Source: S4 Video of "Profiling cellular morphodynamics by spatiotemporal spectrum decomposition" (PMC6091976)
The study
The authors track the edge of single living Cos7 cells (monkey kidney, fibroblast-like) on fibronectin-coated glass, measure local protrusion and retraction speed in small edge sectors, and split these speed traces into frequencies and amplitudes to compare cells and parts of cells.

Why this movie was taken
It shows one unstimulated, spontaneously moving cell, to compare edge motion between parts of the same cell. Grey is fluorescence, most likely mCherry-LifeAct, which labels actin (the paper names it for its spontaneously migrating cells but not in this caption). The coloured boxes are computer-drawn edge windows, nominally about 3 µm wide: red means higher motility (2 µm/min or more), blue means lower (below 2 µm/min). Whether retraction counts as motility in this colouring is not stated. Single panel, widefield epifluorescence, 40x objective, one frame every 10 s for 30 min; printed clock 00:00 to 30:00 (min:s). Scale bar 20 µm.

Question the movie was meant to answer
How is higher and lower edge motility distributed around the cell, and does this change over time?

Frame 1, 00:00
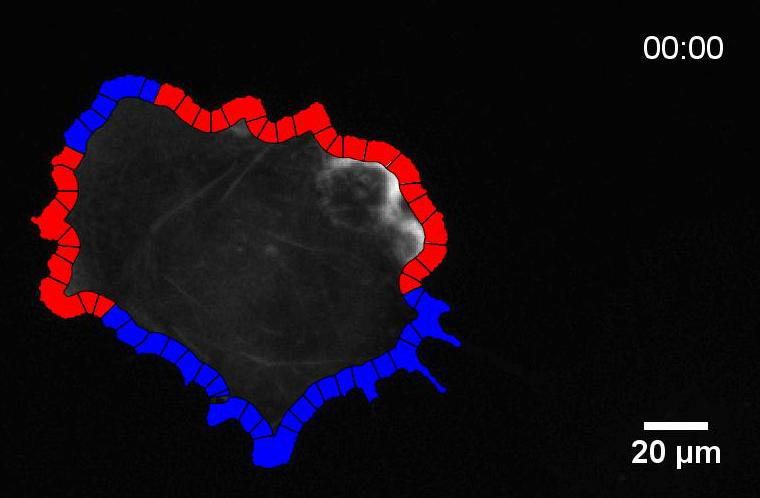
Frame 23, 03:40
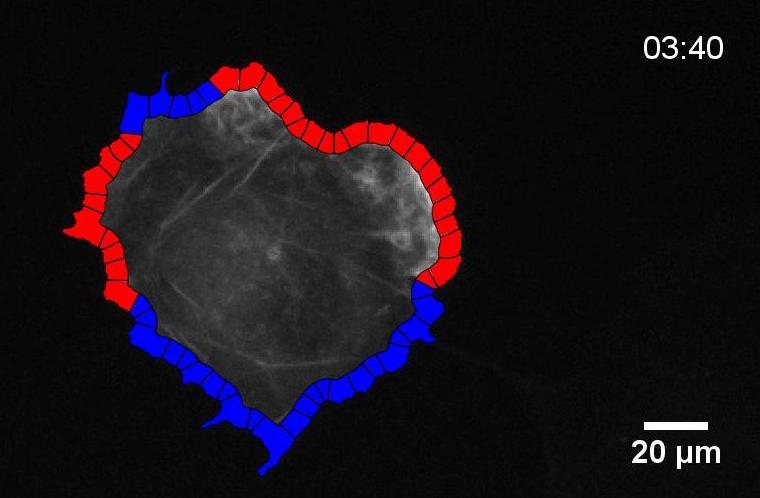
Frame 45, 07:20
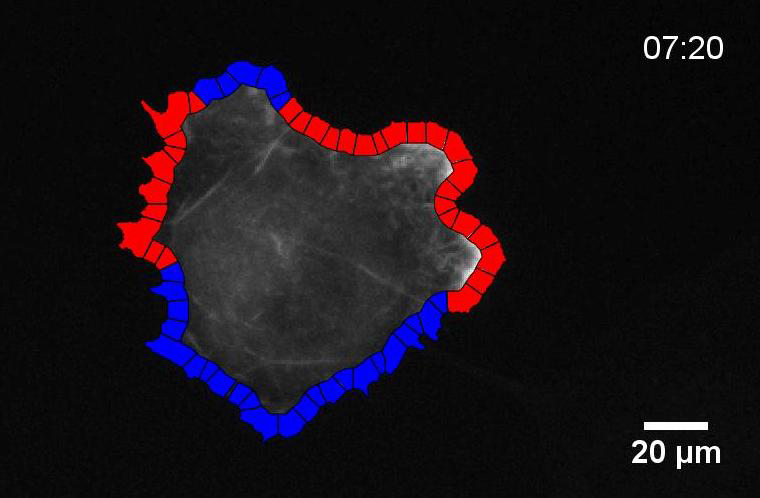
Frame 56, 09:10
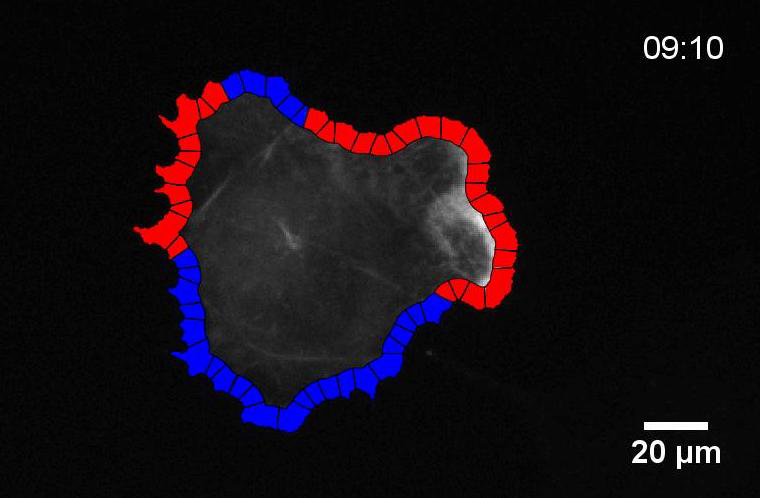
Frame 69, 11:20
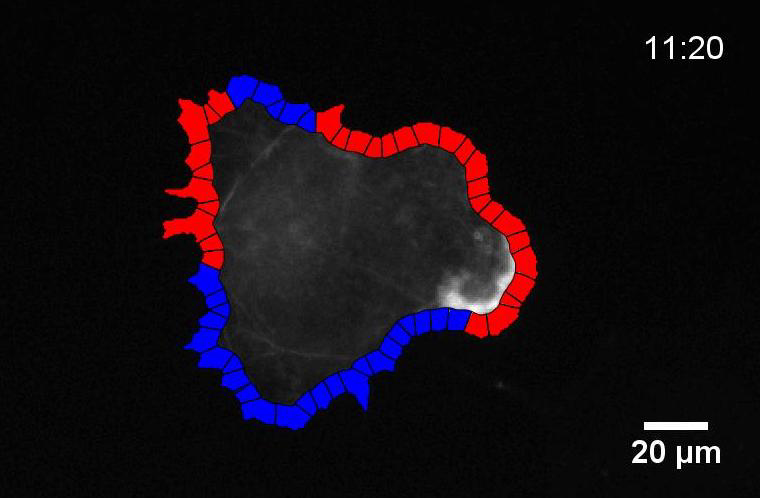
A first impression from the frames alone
Actin bursts at the leading side recur about every three minutes, then the rhythm seems to weaken when a second front opens. Seen: bright marginal actin appears near 00:00, 03:00-03:20, 06:00, 08:30, 11:00-11:20, 14:00-14:30 and 17:00, with dimming or break-up into curls between most of these. The exact site shifts between tips and flanks. After about 19:30 the lower front is weak, and strong actin appears on the upper margin. Inference: this spacing suggests an excitable actin or Rac network with a refractory period, not random ruffling, with the site changing while the timing is kept. The times are read by eye, brightness rescales, and one cell gives few cycles.

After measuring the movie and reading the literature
Three-minute actin rhythm largely reflects a hidden rim
Actin just inside the drawn boxes flares about every 2.8 minutes at the front of one crawling cell, but an uncovered picture of the same cell shows a bright actin rim at both checkable 'dim' moments, so the dips partly reflect boxes covering the edge and a refractory rhythm is not supported.

The test this claim needs is a time course of the uncovered rim, and it cannot be run: the movie covers the outer edge with opaque boxes and the raw images are not supplied. The partial substitutes went against the claim.

A crawling Cos7 cell seems to light up with actin on its advancing side about every three minutes. Just inside the boxes this is true: seven flares in the first 18 minutes of one cell, the last six peaks separated by 2.8, 3.2, 2.2, 3.5 and 2.3 minutes. The rear stays flat, and dividing by cell-body signal removes the display rescaling.

But what happens between flares is not quiet. The source paper's Fig 2a shows this cell without boxes every six minutes. At 12 and 18 minutes, both dim times in the movie, the uncovered rim is bright, with a full crescent at 12 minutes. In the movie the visible band at 12:00 is only half its 11:30 value. The display scaling agrees: if each frame is scaled to its brightest pixel, the hidden rim holds that pixel in most dim intervals. The visible share is 0.83-0.92 in seven of seven flares and 0.59-0.74 in seven of eight troughs, and the inferred overall maximum has no three-minute period (p 0.96). That inference depends on the scaling rule; the figure does not.

Some actin variation is still real. The inferred maximum correlates with the visible band (r 0.51), the bright site drifts, and crests break into curls. Even taken at face value, the rhythm was weak: the same best period in all 12 settings, but only 2 of 12 below p 0.05 for 0-18 minutes, rising to 9 of 12 when the first two minutes are dropped, and failure in most area-weighted traces.

The later weakening also fails. No period is detectable after 18 minutes, but the window is too short, and at 24 minutes the uncovered cell shows both fronts bright.

Mechanism is untested: no Rac signal or perturbation in this cell, and none of five companion movies could test it. Excitable or oscillating lamellipodia are already described, with cycles from about one to twelve minutes; nothing new is established here.

Judgement: ordinary ruffling at a persistent bright front, seen through a mask that makes it look more pulsed than it is. A real pacing of inward ruffle movement remains possible but unlikely.

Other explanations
(a) Real front-wide rhythm near 2.8 min. Needs an unmasked rim trace: cannot be run (raw images absent). The available proxy H shows none (p 0.96), and 2 of 2 unmasked trough frames are bright. For: same best period in 12 of 12 settings. About 10%.
(b) Excitable actin/Rac network with refractory period. Needs Rac reporting and perturbation in this cell, neither available. Intervals never below 2.2 min fit, but 8-13% of noise traces are as regular, and a bright rim during the supposed refractory gaps speaks against it. Below 5% as demonstrated here; ordinary lamellipodial excitability remains possible.
(c) Random ruffling with memory, seen without loss. Fits borderline p values but not the bright rim at 12 and 18 min. It coexists with masking.
(d) Inward motion of ruffles at a real 2.8 min pace: the visible band would time ruffle withdrawal, not actin bursts. Not excluded; needs the same unmasked images.
(e) Circular dorsal ruffles: ring-shaped actin at 0 min; published recurrence 5-6 min, as short as 1 min. Possible for the opening flare.
(f) Brightness rescaling alone: excluded for the visible band by body normalisation and the flat rear.

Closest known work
PMC3914813 (opened, passages): excitable actin model of repeated lamellipodia with a refractory period, fitted to about 12 min PtK1 cycles. Nearest to the reader's claim; differs in period, cell and readout.
PMC4167701 (opened): fibroblast lamellipodia protrude 38+/-30 s and retract 28+/-21 s on fibronectin. Same recurrence, faster.
PMC7380942 (opened): RhoA bursts about once a minute at the leading edge, modelled Rac1/RhoA oscillation. Same class of mechanism; no 3-min actin measure.
PMC10724141 (opened): Rac in protrusion, then Rho in retraction.
PMC4289068 (opened): dorsal ruffles recurring at 5-6 min, as short as 1 min.
Ryan 2012, PMC3318140: seen only in the reference list of a check, not opened.
Left as new: nothing established.

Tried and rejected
My first reading (ordinary quasi-regular ruffling, masking only minor) was dropped after opening Fig 2a. Brightness rescaling as cause of visible flares. Duplicate frames: none. Edge-velocity rhythm: 1.64 min, p 0.31; after 18 min 1.74 min, p 0.23, although a peak test on that late autocorrelation gave p 0.005 and was not pursued. Summed actin vs velocity: r -0.42 at zero lag, p 0.024 over 0-18 min, lost without the first 2 min (r -0.21, p 0.39). Rac1 in S8: p 0.33-0.70, noisy decoding, not counted. Narrow-band p (0.004-0.2) not used, the target came from this movie. First S1 profile failed, redone. H depends on an unproven scaling rule.

